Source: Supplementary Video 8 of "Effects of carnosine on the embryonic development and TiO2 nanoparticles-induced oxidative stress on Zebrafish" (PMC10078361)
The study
The authors place zebrafish embryos, collected within 4 h post fertilization (hpf), in 24-well plates (one per well, 2 mL, 26 ± 1 °C, solution renewed every 24 h) with 0, 0.1, 1, 10 or 20 mM carnosine, and follow them to 96 hpf in a fish embryo toxicity test. Separate experiments test carnosine together with titanium dioxide nanoparticles.

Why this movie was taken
It belongs to a series of control and carnosine clips at 48 and 72 hpf. This one is the 10 mM carnosine group at 72 hpf. Single panel, one larva in a dish or well, seen in colour by ordinary light through a binocular microscope with camera; no fluorescent marker, and the genotype is not stated. No clock or scale bar is visible; frame interval and magnification are not given. About half of the 919 frames are repeats. The "clideo.com" text is a video-editor watermark.

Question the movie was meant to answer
What do the body form, heartbeat and any movement of a larva kept in 10 mM carnosine look like at this age?

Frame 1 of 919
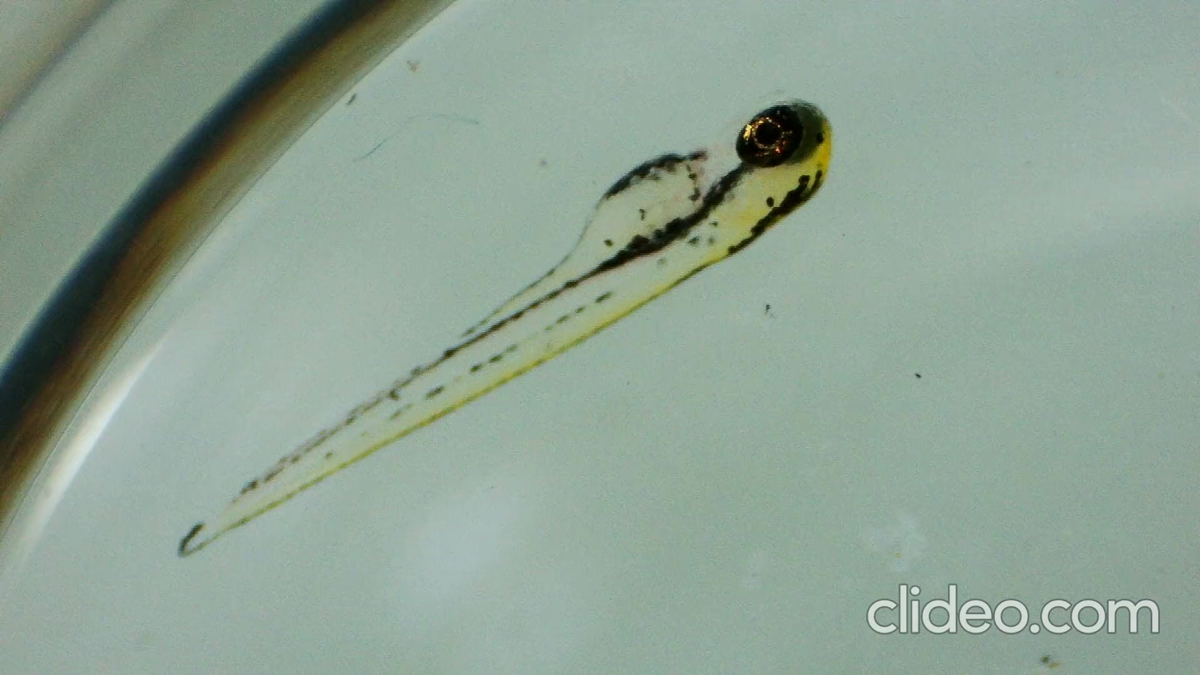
A 72 hpf zebrafish larva, hatched and free of its chorion, lies on its side. At this age it still lives on yolk, while a two-chambered heart, tucked between the yolk and the underside of the head, drives blood through the trunk and tail. Segmental trunk muscle, commanded by hindbrain and spinal circuits, powers bouts of swimming. Carnosine (β-alanyl-histidine) is known from other work as a pH buffer, metal chelator and antioxidant; here the question is whether continuous exposure to 10 mM disturbs body form, heartbeat or movement.

So far its form looks well developed. The trunk is straight from head to tail, with no obvious curvature, and the remaining yolk tapers into its extension without gross swelling. Neural-crest-derived pigment cells have differentiated: melanophores line the back, flank and belly and cap the yolk, xanthophores tint the head and back, and reflective iridophores ring the pupil of a heavily pigmented eye. A faint haemoglobin tint at the front of the yolk marks blood entering the heart region, where no large pericardial oedema is evident. The heart chambers are not resolved, and one frame cannot show beating or swimming. Without a matched control alongside, normal-looking anatomy does not exclude subtler effects.

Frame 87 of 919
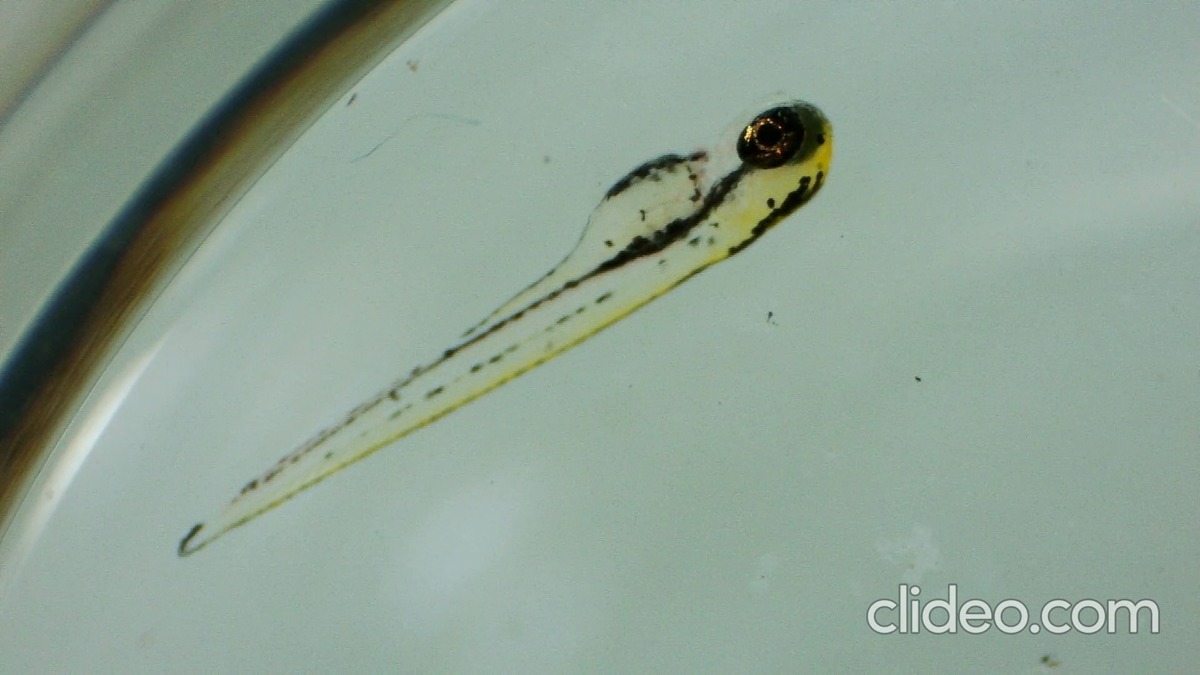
The heart is beating. The blood-tinted spot at the front of the yolk swells and shrinks in a steady alternation, and the tissue just dorsal to it changes in the opposite sense, as expected if blood is passed between atrium and ventricle or one chamber rocks as it empties. About 16 cycles fit between frame 1 and here, roughly one every 5.4 file frames. This is the slowest rhythm that fits, because so few distinct images per beat could hide a faster one, and without a frame interval it cannot become beats per minute.

The trunk muscle, in contrast, generates no swimming bout; the body stays straight and the head shifts by only about 0.2% of body length. A quiet spinal motor circuit would give this picture. In other work, larvae of this age spend long periods motionless between short bouts and often lie on their side, because the swim bladder is not yet inflated and balance control is immature. Stillness here is therefore not evidence that carnosine has impaired nerve or muscle, though without a touch test it does not show normal responsiveness either.

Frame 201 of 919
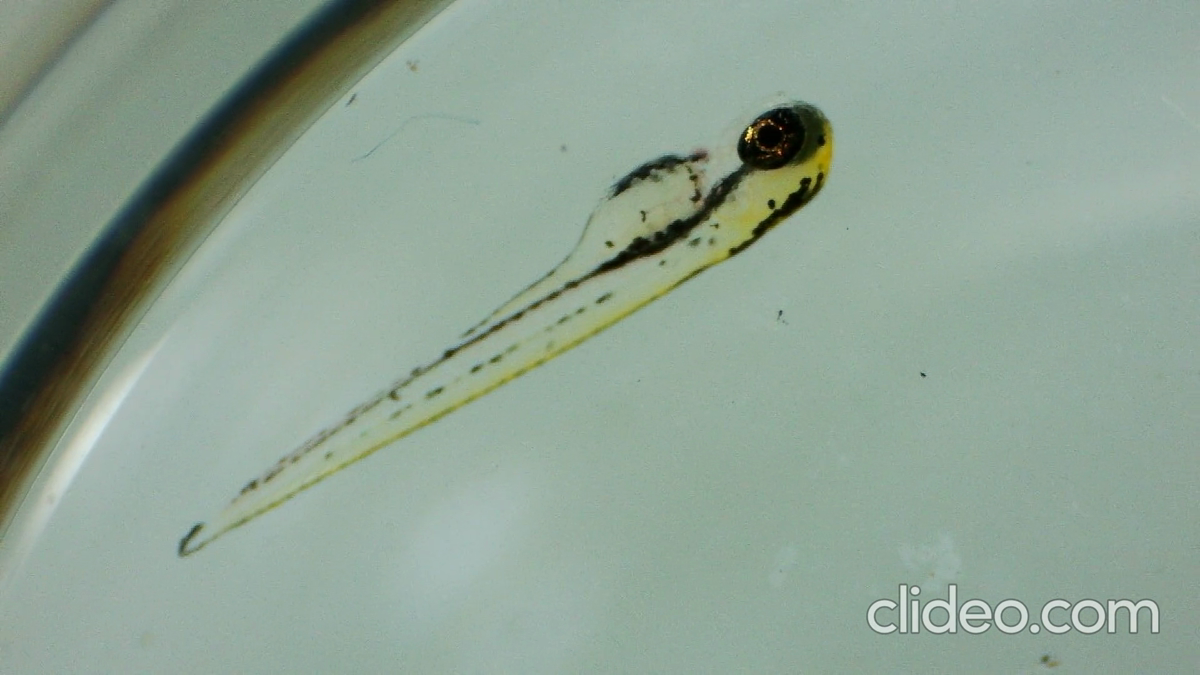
The heart keeps its regular beat while the skeletal muscle rests. The blood-tinted spot at the front of the yolk fills and empties about 21 more times since frame 87, with no missed or doubled cycle, so contraction of the heart is driving blood through this region under 10 mM carnosine.

The spinal circuits trigger no visible swimming bout or tail flick, and the trunk keeps its straight line from head to tail tip. This stillness belongs to the animal rather than to a frozen recording, because the heart beats and fine particles in the water beside it drift slowly. It is probably lying on the bottom; before swim bladder inflation, larvae are known to be denser than water and sink between bouts. The slow drift does not provoke an escape, but so weak a flow is no real test of sensory responsiveness. Yolk outline and pigment pattern show no clear change, so there is no new sign of swelling or deformity.

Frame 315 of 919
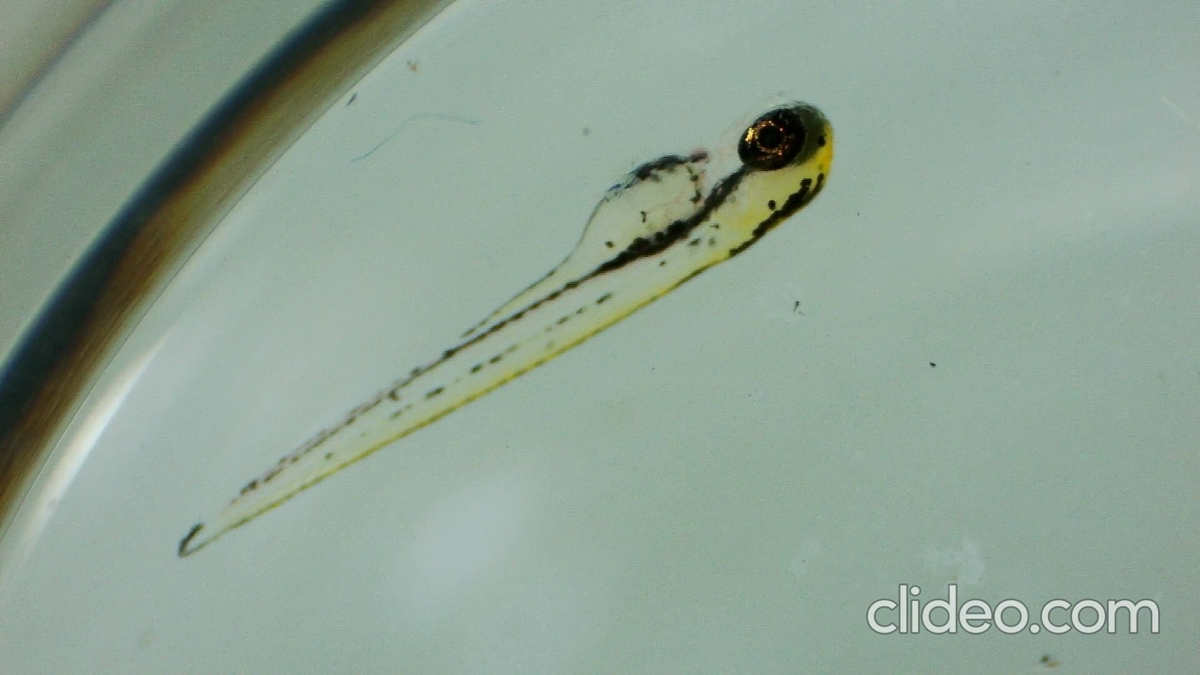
The heart goes on beating, about 21 cycles since frame 201, and the blood-tinted spot at the front of the yolk returns to much the same size after each one. Steady emptying with no growth of the spot argues against blood pooling at the inflow, and there is no sign of bleeding.

The larva makes no swimming bout, tail flick or clear eye movement, so its spinal motor circuits remain visibly silent. Such stillness is compatible with adequate oxygen supply: in other work, the gills of larval zebrafish do not take over most oxygen uptake until about two weeks after hatching [PMC9923008], so a larva this young relies mainly on its skin.

Melanophores at the rear of the yolk cap turn pale and broken late in this interval. Drifting debris crossing them is more likely than melanosome movement inside the cells, since the change is local and neighbouring melanophores keep their form. The yolk outline and straight trunk are unchanged.

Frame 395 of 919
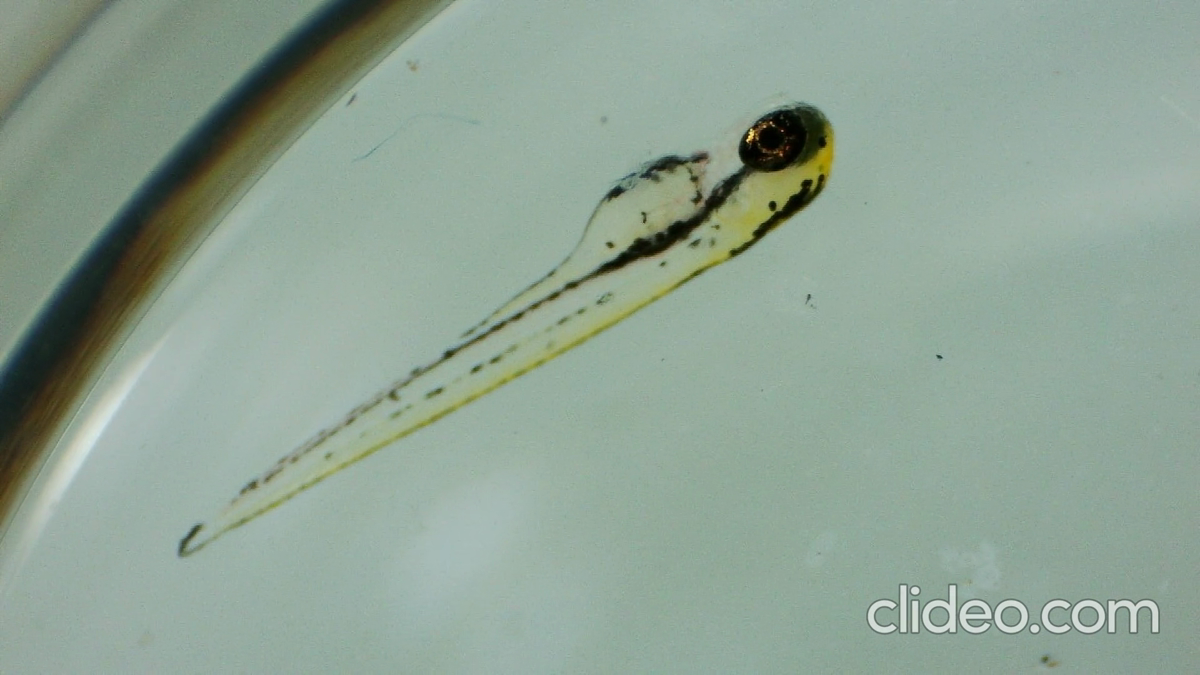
The larva makes a minute twitch just after frame 315. The eye shifts first, and by the next distinct image the head jerks forward by less than 0.1% of body length; the movement fades along the yolk and trunk and leaves the tail still. Its suddenness, and the eye moving before the head, fit a brief contraction of eye and anterior trunk muscle better than a nudge of the dish, which would have moved the tail too. It shows that some motor drive is intact, but no swimming bout or tail flick follows. The heart keeps beating through the twitch, about 15 cycles in this interval.

The pale patch on the yolk cap creeps toward the head, and the melanophores behind it become dense again. One flank melanophore now looks like an open loop and probably has debris passing over it too, since its neighbours are unchanged; real melanosome dispersal would not travel from cell to cell in this way. The yolk and heart region show no new swelling.

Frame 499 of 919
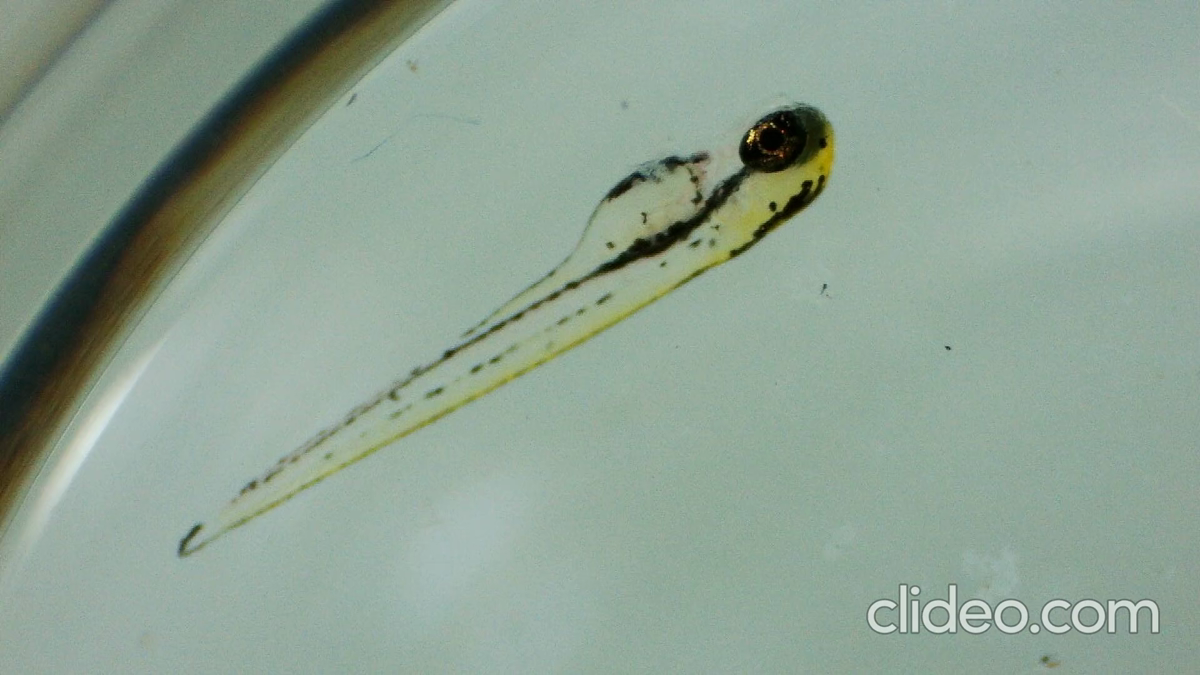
The heart keeps its rhythm, about 19 more cycles since frame 395, while the larva otherwise returns to rest: the spinal circuits recruit no visible swimming bout or tail flick, and the eye keeps its orientation. The head and trunk remain translucent. In other work, dying larval tissue turns cloudy as its proteins coagulate, so this clarity, together with a beating heart, argues against widespread tissue death under 10 mM carnosine, though it cannot reveal early or local damage.

The flank melanophore that looked like an open loop is a compact dark spot again, like its neighbours, and the pale patch on the yolk cap has moved on toward the heart with intact melanophores behind it. Both changes support passing debris over a redistribution of melanosomes. The yolk and heart region show no new swelling.

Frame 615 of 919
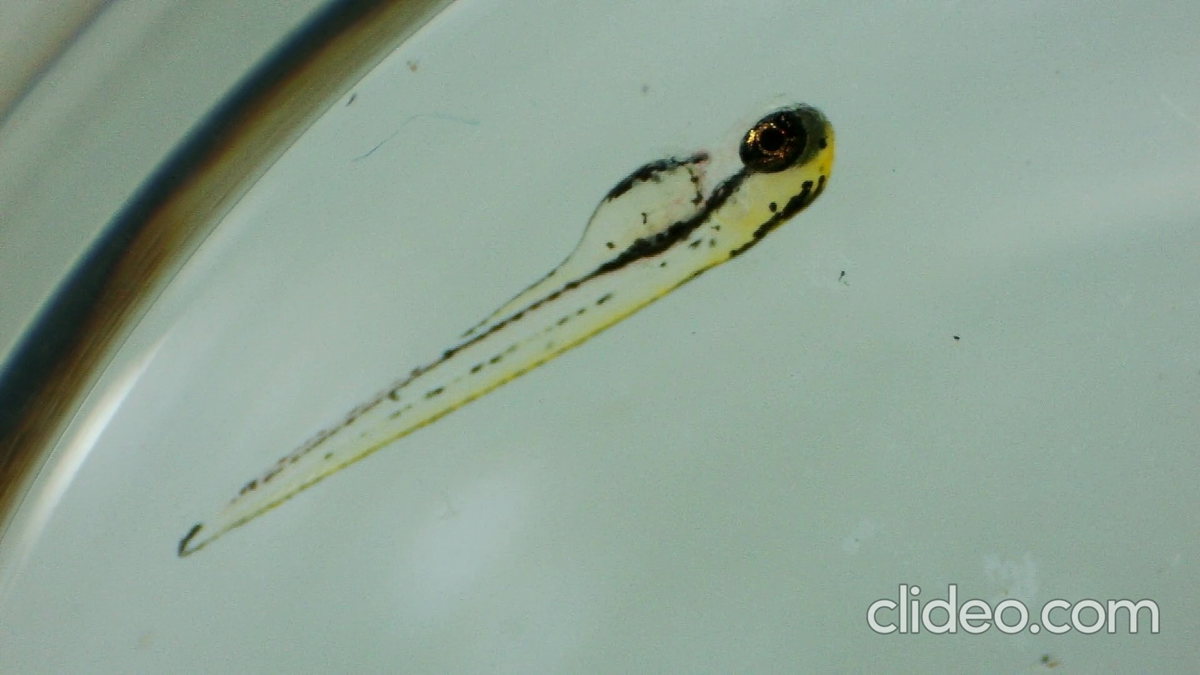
The heart continues to beat regularly, about 21 cycles since frame 499, so blood is being moved rather than merely held at the front of the yolk. The larva otherwise stays at rest: the spinal circuits recruit no visible swimming bout or tail flick, which still cannot separate ordinary rest from reduced motor drive.

A faint pink line follows the ventral side of the trunk and tail, where the main axial artery and vein run. Colour fringing along the melanophores contributes to it in the trunk, where a bluish edge lies on the opposite side of the stripe. In the tail the pink lacks that partner and is more probably haemoglobin, which would mean red cells reach the far end of the circuit and have not all collected at the heart's inflow. The line shows no pulse of its own, so flow in the trunk vessels is inferred from the beating heart and not seen. The yolk and heart region show no new swelling.

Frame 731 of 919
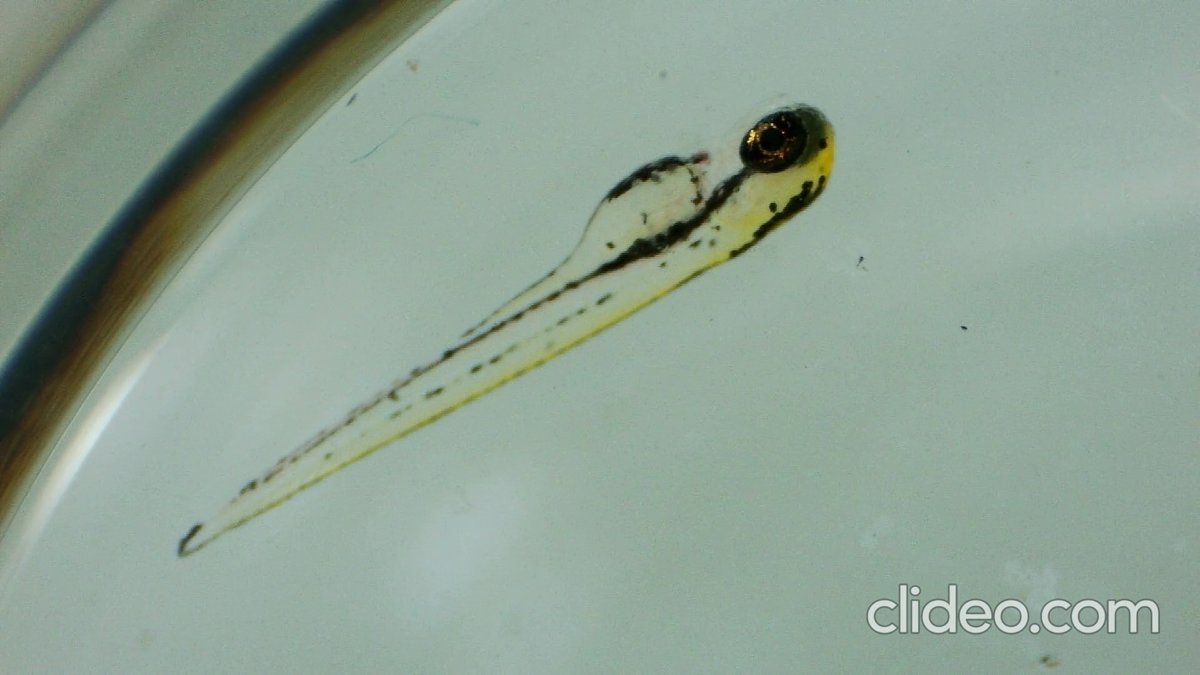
The heart still beats at an even pace, with about 21 cycles since frame 615. The blood-tinted spot at the front of the yolk looks fuller at some moments and smaller at others because successive images catch it at different points of the cycle; the tissue dorsal to it darkens as it clears, which colour noise would not do.

The spinal circuits recruit no visible swimming bout or tail flick, and the straight trunk holds still while particles in the water keep drifting past the head. The longer quiet period adds no evidence for or against a carnosine effect on motor drive.

The pink line along the ventral trunk and tail keeps the same strength, so nothing suggests that red cells are draining from or collecting in the axial vessels. The yolk and heart region show no new swelling.

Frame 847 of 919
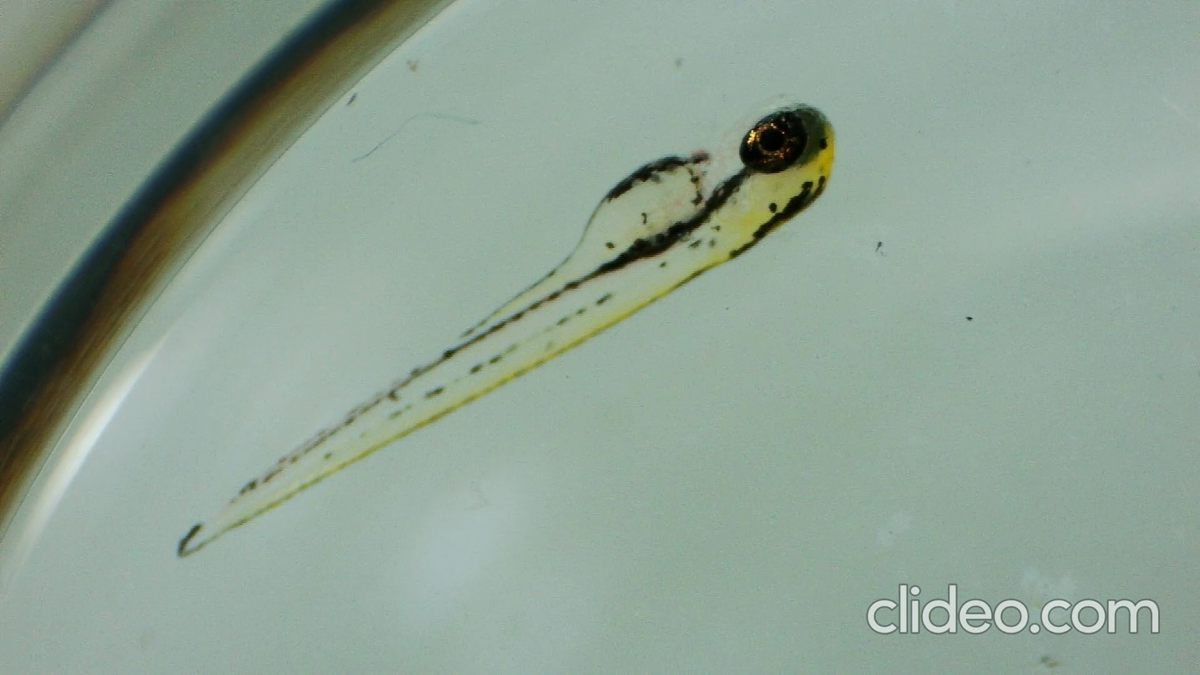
The heart beats on, about 21 cycles since frame 731. The blood-tinted spot sits at the front ventral corner of the yolk, where the common cardinal veins are known to deliver returning blood to the atrium, so its rhythmic filling and emptying is probably mainly atrial. The tissue dorsal to it, toward the head, alternates with it and may be the ventricle, although the chamber walls are not resolved. The cycles stay evenly spaced, with no pause or dropped beat.

The larva makes no swimming bout or tail flick in this interval, and the trunk holds still while particles creep past the head, which adds no evidence for or against a carnosine effect on motor drive. The yolk and heart region show no new swelling, and the tissue stays translucent. So far, this one larva in 10 mM carnosine shows no gross deformity and a regular heartbeat, but subtler cardiac or behavioural effects remain untested here.

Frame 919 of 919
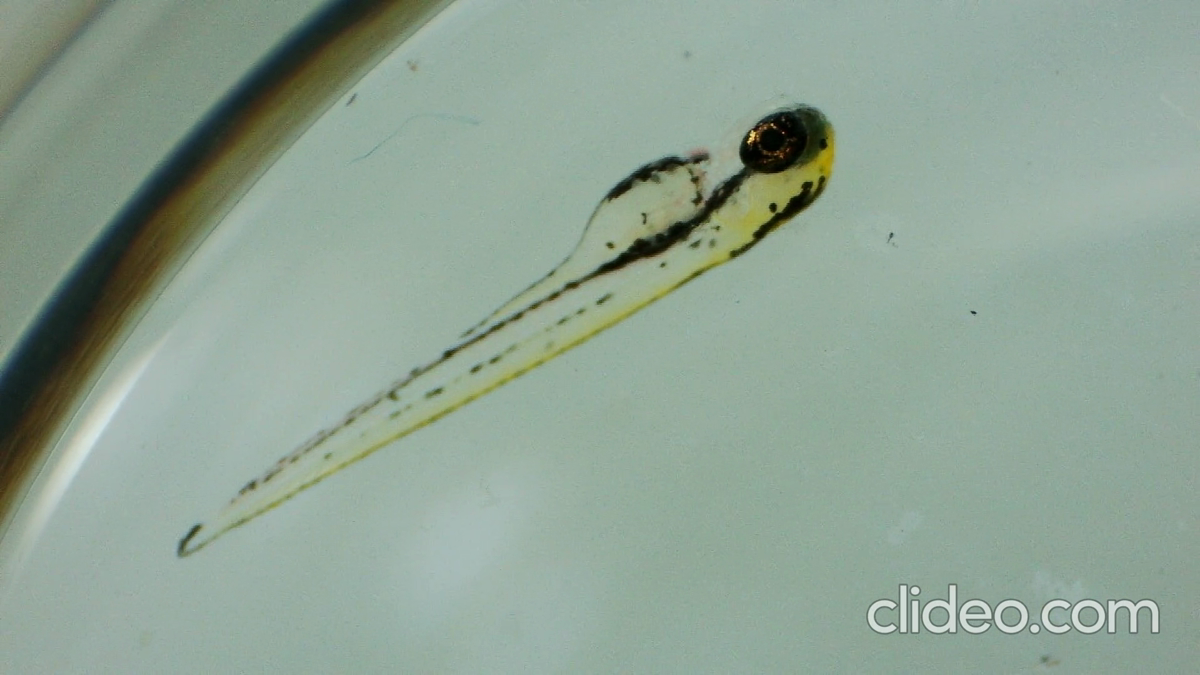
The larva ends the recording alive, with its heart still beating: about 13 cycles since frame 847, as strong and even as before. The blood-tinted spot looks pinker and less dense in the last image because that image catches one phase of the beat; neighbouring images show the other phase. No swimming bout, tail flick or clear eye movement accompanies it, so the quiet belongs to skeletal muscle alone.

On body form, this larva, kept in 10 mM carnosine, has a straight trunk, a tapering yolk, well-patterned melanophores and xanthophores, and no gross swelling around the heart. Axis formation, eye growth and neural crest pigmentation have therefore proceeded without obvious disruption. Rhythm is regular, but a rate in beats per minute would need the frame interval, and motor responsiveness a touch test and matched controls.

